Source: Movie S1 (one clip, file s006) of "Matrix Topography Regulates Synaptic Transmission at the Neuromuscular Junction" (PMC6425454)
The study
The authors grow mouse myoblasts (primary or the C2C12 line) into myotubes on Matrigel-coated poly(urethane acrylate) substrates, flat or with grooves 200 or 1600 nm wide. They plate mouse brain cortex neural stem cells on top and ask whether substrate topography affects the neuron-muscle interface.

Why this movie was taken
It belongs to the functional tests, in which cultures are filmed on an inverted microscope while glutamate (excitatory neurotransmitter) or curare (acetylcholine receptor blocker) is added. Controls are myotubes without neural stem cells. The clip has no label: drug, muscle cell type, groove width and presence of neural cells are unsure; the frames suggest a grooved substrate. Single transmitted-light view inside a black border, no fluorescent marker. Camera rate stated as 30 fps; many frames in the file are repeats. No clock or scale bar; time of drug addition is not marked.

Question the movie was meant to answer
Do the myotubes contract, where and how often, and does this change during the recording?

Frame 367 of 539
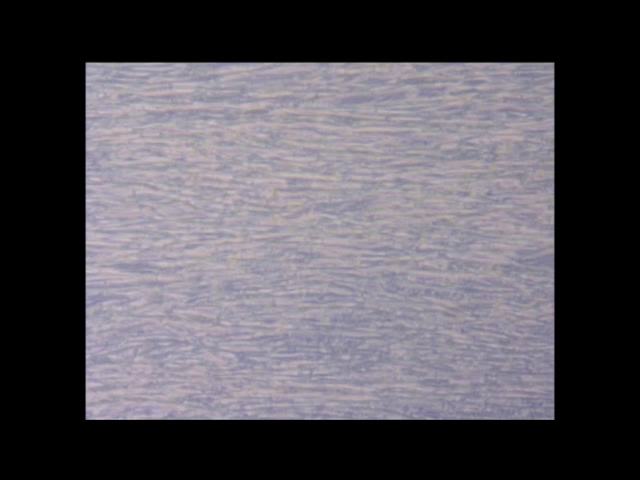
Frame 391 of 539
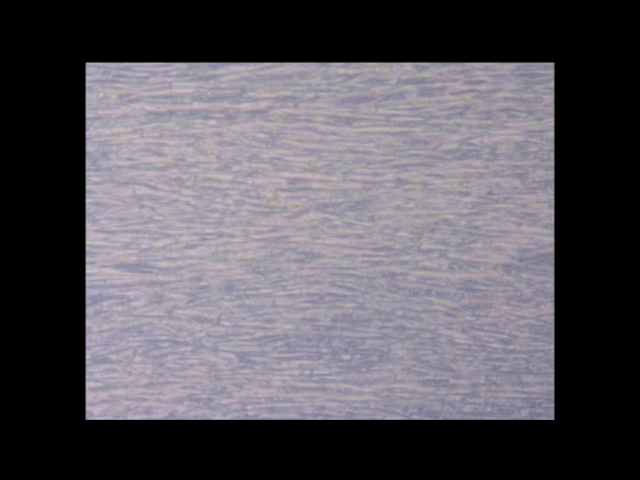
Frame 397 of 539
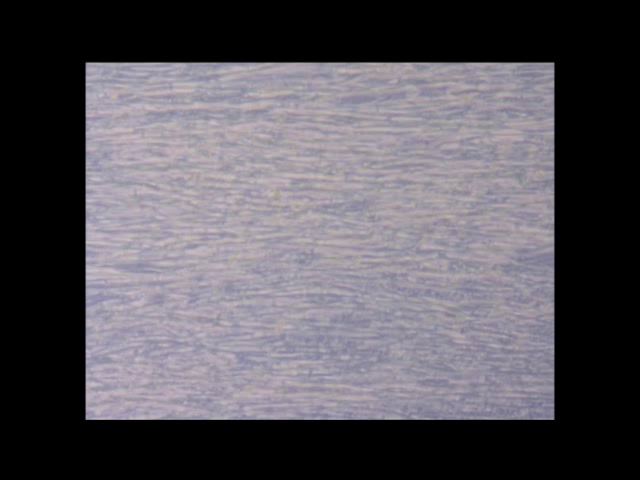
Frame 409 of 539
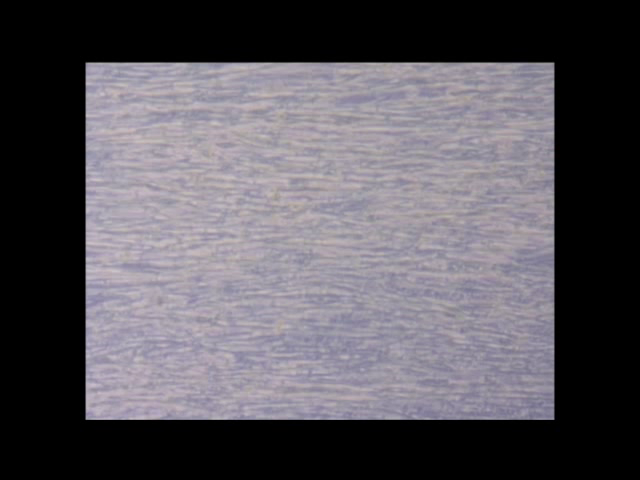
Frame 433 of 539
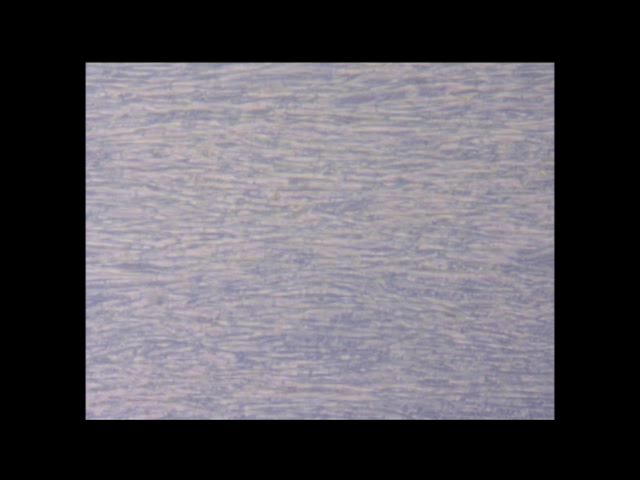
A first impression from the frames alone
One wide contraction after about 13 s of complete apparent rest. Seen: fibres hold their places through frame 382, begin sliding along their axis by frame 391, peak around frames 403-408 and partly recoil by 433. Known: skeletal myotubes have little gap-junction coupling once mature, so many fibres acting within a few tenths of a second normally need a common trigger or mechanical drag. Inference: a shared stimulus, such as glutamate acting through neurons, is attractive. A direct muscle effect, a spontaneous event or a jolt from fluid addition also fits. Drug, timing and presence of neural cells are unknown.

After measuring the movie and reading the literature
Quiet muscle sheet shortens once, probably at curare addition
A nearly still sheet of cultured muscle fibres shortens once by about half a percent and does not fully return, probably when the relaxant drug curare was added, so a reaction to adding liquid is likelier than a nerve-driven twitch.

What is missing comes first: no film of plain vehicle, no calcium signal and no logged addition time were available, so the cause of this movement is inferred.

The movement itself is real. A sheet of aligned myotubes lies almost still for 13 seconds. Within 0.4 s, 77% of 48 patches shift by more than half a pixel. The first image shows mainly a small push to the right; then upper-left fibres slide right and lower fibres left, and all six rows shorten, by 0.56% on average (95% interval 0.37-0.73). At the end 0.41% remains. Rigid stage motion, focus and compression do not explain it.

The clip is probably the curare film of primary cells on 200 nm grooves. Twelve files match twelve table rows, and disturbances in four of four assigned films fall within about a second of the listed times. The match is imperfect: the table says "response time", and figure arrows differ by about half a second. The first reader's common trigger therefore survives, but glutamate acting through neurons probably does not. The glutamate film s003 shares part of the same field; it jumps rigidly and does not deform.

Two of five other movies repeat a lasting deformation, both assigned to curare. In s005 it follows the jolt by about 1.8 s, after the light has nearly settled, which favours living shortening. In s007 the tracking is noisy and the sheet lengthens before it shortens, which drag could also produce. Two presumed cultures without neural cells show light dips and no deformation. An imposed deformation of the same size was detected in all three negative films, so the tracker was not blind, but the optics of those two differ.

I give active contraction about 55% and passive drag about 35%. Fresh medium alone raises calcium in C2C12 myotubes (PMC6200277), so a reaction to addition needs no new biology. A curare-specific contracture is possible but untested, about 10%.

The paper probably plots this event as a spike near 13.4 s, treated as ordinary contraction before inhibition. Its scoring rule, which states no threshold, yields several contractions per second from the nearly still stretch in my version. My version also keeps scoring noise afterwards, where the figure is silent, so I question the plotted baseline without having reproduced it. The useful lesson is practical: such films need a vehicle control and a noise threshold.

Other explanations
1. Passive drag, flexing or detachment caused by liquid or pipette (about 35%). For: rightward push first, light step, no full recoil, lengthening first in s007. Against: convergent shortening in all rows; delay of about 1.8 s in s005; not seen in s003, s015, s018, though the last two had different optics and, by assumption, no neural cells, and their light dips only suggest an addition.
2. Glutamate acting through neurons, the first reader's attractive reading (about 5%). Against: clip assigned to curare; 0 of 1 glutamate film deforms although it shares most of the tracked upper field. Carry-over glutamate is not excluded.
3. Spontaneous contraction by chance (about 4%). Against: one event in 18 s near the listed time, and events near listed times in the other 2 curare films.
4. Codec, splice or focus artefact (about 1%). Against: several successive images, structured, lasting, no sharpness jump.
5. Curare-specific contracture (about 10%, a subset of active contraction). 3 of 3 primary-cell curare films against 0 of 1 glutamate film; no C2C12 curare film was opened and no vehicle exists, so it cannot be separated from addition itself.

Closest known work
Nearest opened: PMC6200277. Same: adding fresh medium raises calcium at once in C2C12 myotubes, and medium exchange releases protein without measured osmolality differences. Differs: C2C12 alone, no neurons or curare; movement on addition is not reported in the passages read. Left as new: only the mechanical picture, one lasting shortening in 3 primary-cell curare clips.
PMC6425454 (source, opened): same clip and probably the same spike, read as the last contractions before block.
PMC12127885 (abstract only): Piezo1 in C2C12 myotubes, a possible mechanical route, no liquid addition.
PMC7599749 and PMC4605379 (abstract openings only): nerve-muscle cultures, leads only.

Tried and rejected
Rigid jump: rejected for main (rigid 0.7 px or less, residual p90 2.3 px), accepted for s003. Focus: no sharpness step. Codec cadence: present throughout, too small. Simple uniform shortening: a linear fit explains 63% of axial motion at 405. Insensitive tracker in the negatives: rejected by imposed deformation.
Separate dishes for s003 and s006: rejected; 84 patches share a smooth offset (about 119 rows, 3.3 degrees; median correlation 0.78), against at most 0.40 and incoherent offsets for s007. s003 resembles s006 before the event more than after (0.28-0.33 against 0.53 px), suggesting s003 came first; filming afterwards with recovery is not excluded.
s007 is weak evidence: its 90th-percentile residual is already 0.7 px before the event, and its flash image is distorted.
First tracker call failed on a library argument. Searching for curare-evoked myotube contraction found nothing relevant.

